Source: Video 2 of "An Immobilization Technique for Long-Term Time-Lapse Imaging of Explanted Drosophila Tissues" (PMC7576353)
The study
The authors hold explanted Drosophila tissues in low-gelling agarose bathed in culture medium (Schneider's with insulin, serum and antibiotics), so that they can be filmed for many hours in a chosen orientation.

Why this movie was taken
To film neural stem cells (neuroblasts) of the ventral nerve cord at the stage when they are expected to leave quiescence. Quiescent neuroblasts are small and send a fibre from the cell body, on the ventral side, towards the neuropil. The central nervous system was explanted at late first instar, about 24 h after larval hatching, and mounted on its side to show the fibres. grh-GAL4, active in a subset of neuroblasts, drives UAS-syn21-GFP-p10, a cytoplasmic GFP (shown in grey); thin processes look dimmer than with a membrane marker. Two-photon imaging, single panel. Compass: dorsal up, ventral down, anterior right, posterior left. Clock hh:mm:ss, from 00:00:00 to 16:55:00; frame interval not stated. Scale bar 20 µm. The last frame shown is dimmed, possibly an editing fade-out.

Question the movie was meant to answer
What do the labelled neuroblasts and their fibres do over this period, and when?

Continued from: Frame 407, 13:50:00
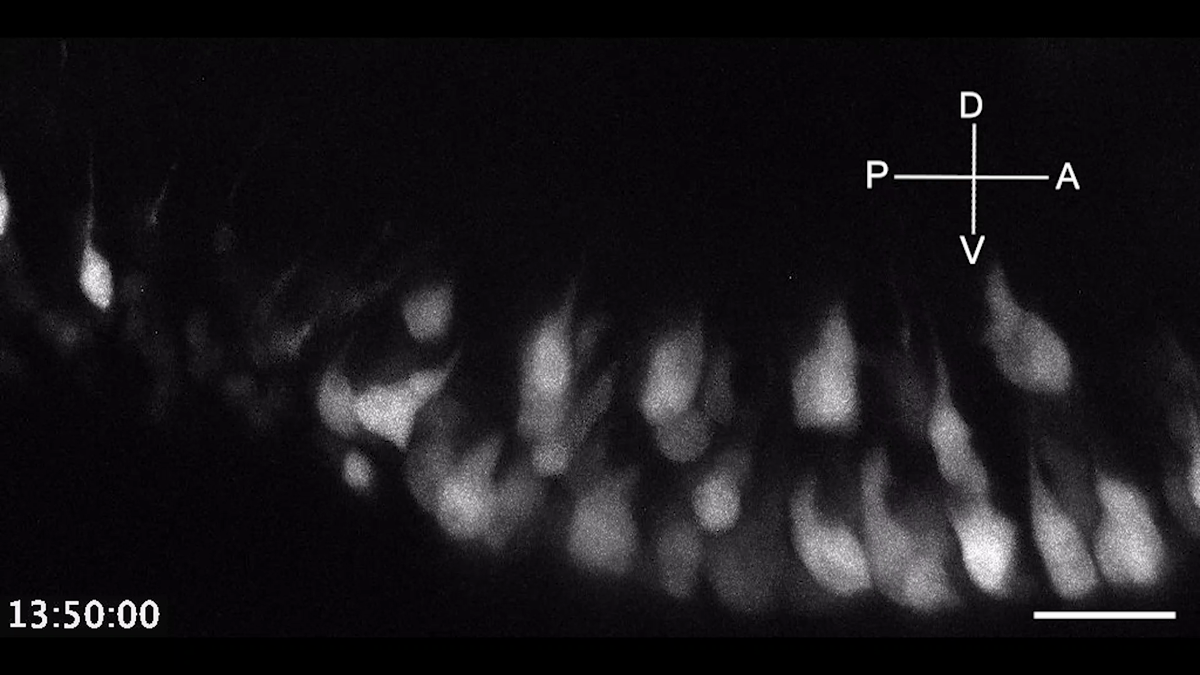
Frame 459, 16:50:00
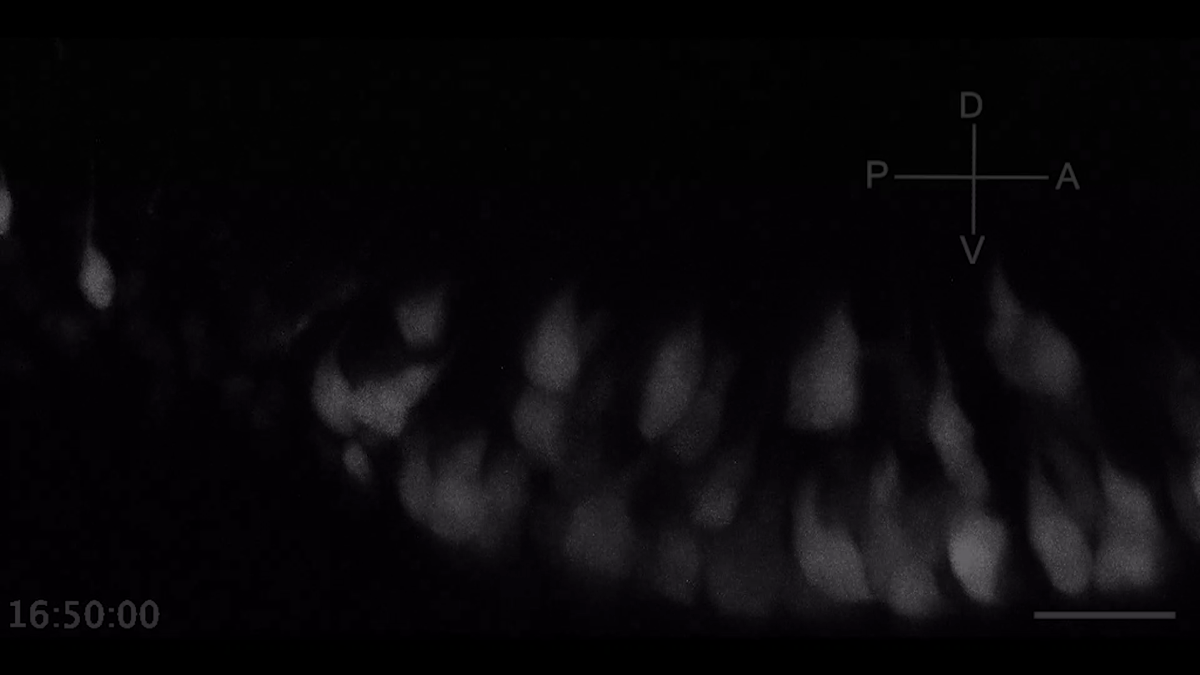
Neuroblast cycling continues at a modest pace, with one clear division. The far-anterior ventral cell that was losing its dorsal point by 13:50 pinches at 14:10 into a ventral soma of about 9–10 µm and a dorsal body of about 5–6 µm. This is its second division, nearly ten hours after the one at 04:15. The two parts press together again by 14:40 and the cell regains a dorsal taper, which the daughters probably form. Such re-tapering shows why a smooth outline here does not mean that no division occurred.

The dorsal-most neuroblast keeps a notch between its soma and the fibre-bearing dorsal compartment, supporting a lasting daughter over a passing swelling. The ganglion mother cell born at 09:30 remains in place, now merging in outline with the teardrop cell beside it, which probably reflects contact. In mid-cord, a tapered neuroblast and a rounder body of similar width, ventral to it, separate more clearly after 16:30. Because a dimmer ventral body was already present, overlapping cells are likelier than a new division, although the upper soma also looks rounder.

The brightest posterior neuroblast remains small and undivided, apparently still quiescent despite insulin in the medium; its thin fibre has become fainter. The overall dimming near the end is an editing fade, not GFP loss.

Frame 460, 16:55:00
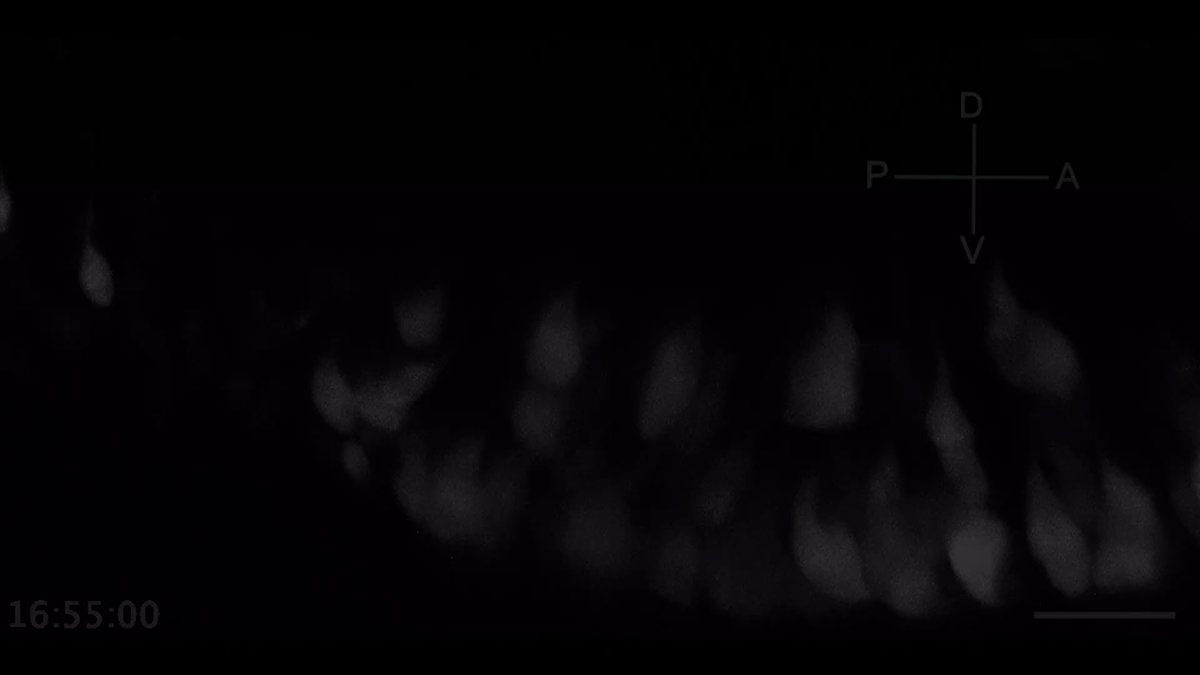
The neuroblasts did not visibly change over these last five minutes. Earlier cleavages appeared within single five-minute steps, so this interval could have caught one, but no cell rounds up or pinches in two. The uniform dimming belongs to the editing fade and says nothing about GFP or cell health.

The dorsal-most anterior neuroblast keeps the notch between its soma and the compartment carrying the fibre base, and the small cell born at 09:30 still lies between the teardrop cell and its bright mother. The brightest posterior neuroblast remains small.

Over nearly 17 hours, then, the movie shows uneven reactivation: many anterior and mid-cord neuroblasts divided unequally from 01:45 onward, several of them twice, while this posterior cell apparently stayed quiescent. In the clearest first divisions the fibre faded from view as the cell rounded and a process reappeared on the small dorsal daughter; in later ones the dorsal process stayed in view. Inheritance of the fibre by the ganglion mother cell is the likeliest reading, but cytoplasmic GFP does not resolve the membranes between touching cells.

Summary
Quiescent neuroblasts keep a small ventral soma and a fibre toward the neuropil. In other work, glial insulin-like peptides acting through PI3K drive their growth and return to division [PMC3087489]. Here, grh-GAL4 neuroblasts started unequal: small and thin-fibred posteriorly, larger and thicker-based anteriorly. Anterior and mid-cord cells then woke one by one. In the clearest first divisions the taper was drawn in, the soma rounded to about 8–9 µm and moved a few micrometres dorsally, and after roughly 20–30 minutes a daughter about 4 µm across budded dorsally. Two arrowed cells divided at 01:45 and 02:00 and the third probably at 04:05; others followed at 04:10, 04:15, 04:50, 05:15, 06:40, 06:45, 07:05 and 09:30. Several divided again, at about 07:00, 08:55, 10:40, 12:45, 12:50, 13:50 and 14:10, some less clearly than others. The brightest posterior cell never divided.

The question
The movie shows labelled neuroblasts leaving quiescence asynchronously and dividing unequally from 01:45, with the small daughter on the neuropil-facing side. The fibre usually fades from view during the first rounding, and a taper returns within about ten minutes on the small daughter. At later divisions a dorsal process stays visible while the mother rounds, probably because an earlier daughter already holds it. This favours inheritance by the ganglion mother cell over permanent retraction. A membrane-labelled movie from the same study shows the thin fibre on a rounded neuroblast and then on its daughter, and a review describes the same result [PMC10913722]. Cytoplasmic GFP alone cannot exclude brief withdrawal and regrowth. Overlapping cells and focus hide some daughters.

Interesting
First, cycle times differ. Pairs of divisions lie about 3 h 20 min (first division only probable), 4 h 50 min, 5 h 25 min, 5 h 40 min, 7 h, 8 h and 10 h apart. Lineage identity, or limited nutrients and insulin in culture, could explain this. The spread is fairly secure, although out-of-focus divisions could lengthen some intervals; its cause is unknown. Lineage markers and an insulin dose series would help.

Second, the brightest posterior cell stays about 4 µm wide and undivided in the same medium, although its fibre base thickens slightly and a small ventral hook appears for some hours. It may be waiting for a local signal or be arrested differently; G2-arrested neuroblasts wake before G0 ones in other work [PMC6486397]. FUCCI reporters and neuroblast-specific PI3K activation would test this.

Third, somata shift dorsally by about 2–7 µm as they round and return ventrally at cleavage. A fibre anchored in the neuropil might pull the rounding cell, or crowding might push it; I favour the first, with low confidence. Cutting the fibre by laser before mitosis would separate them.

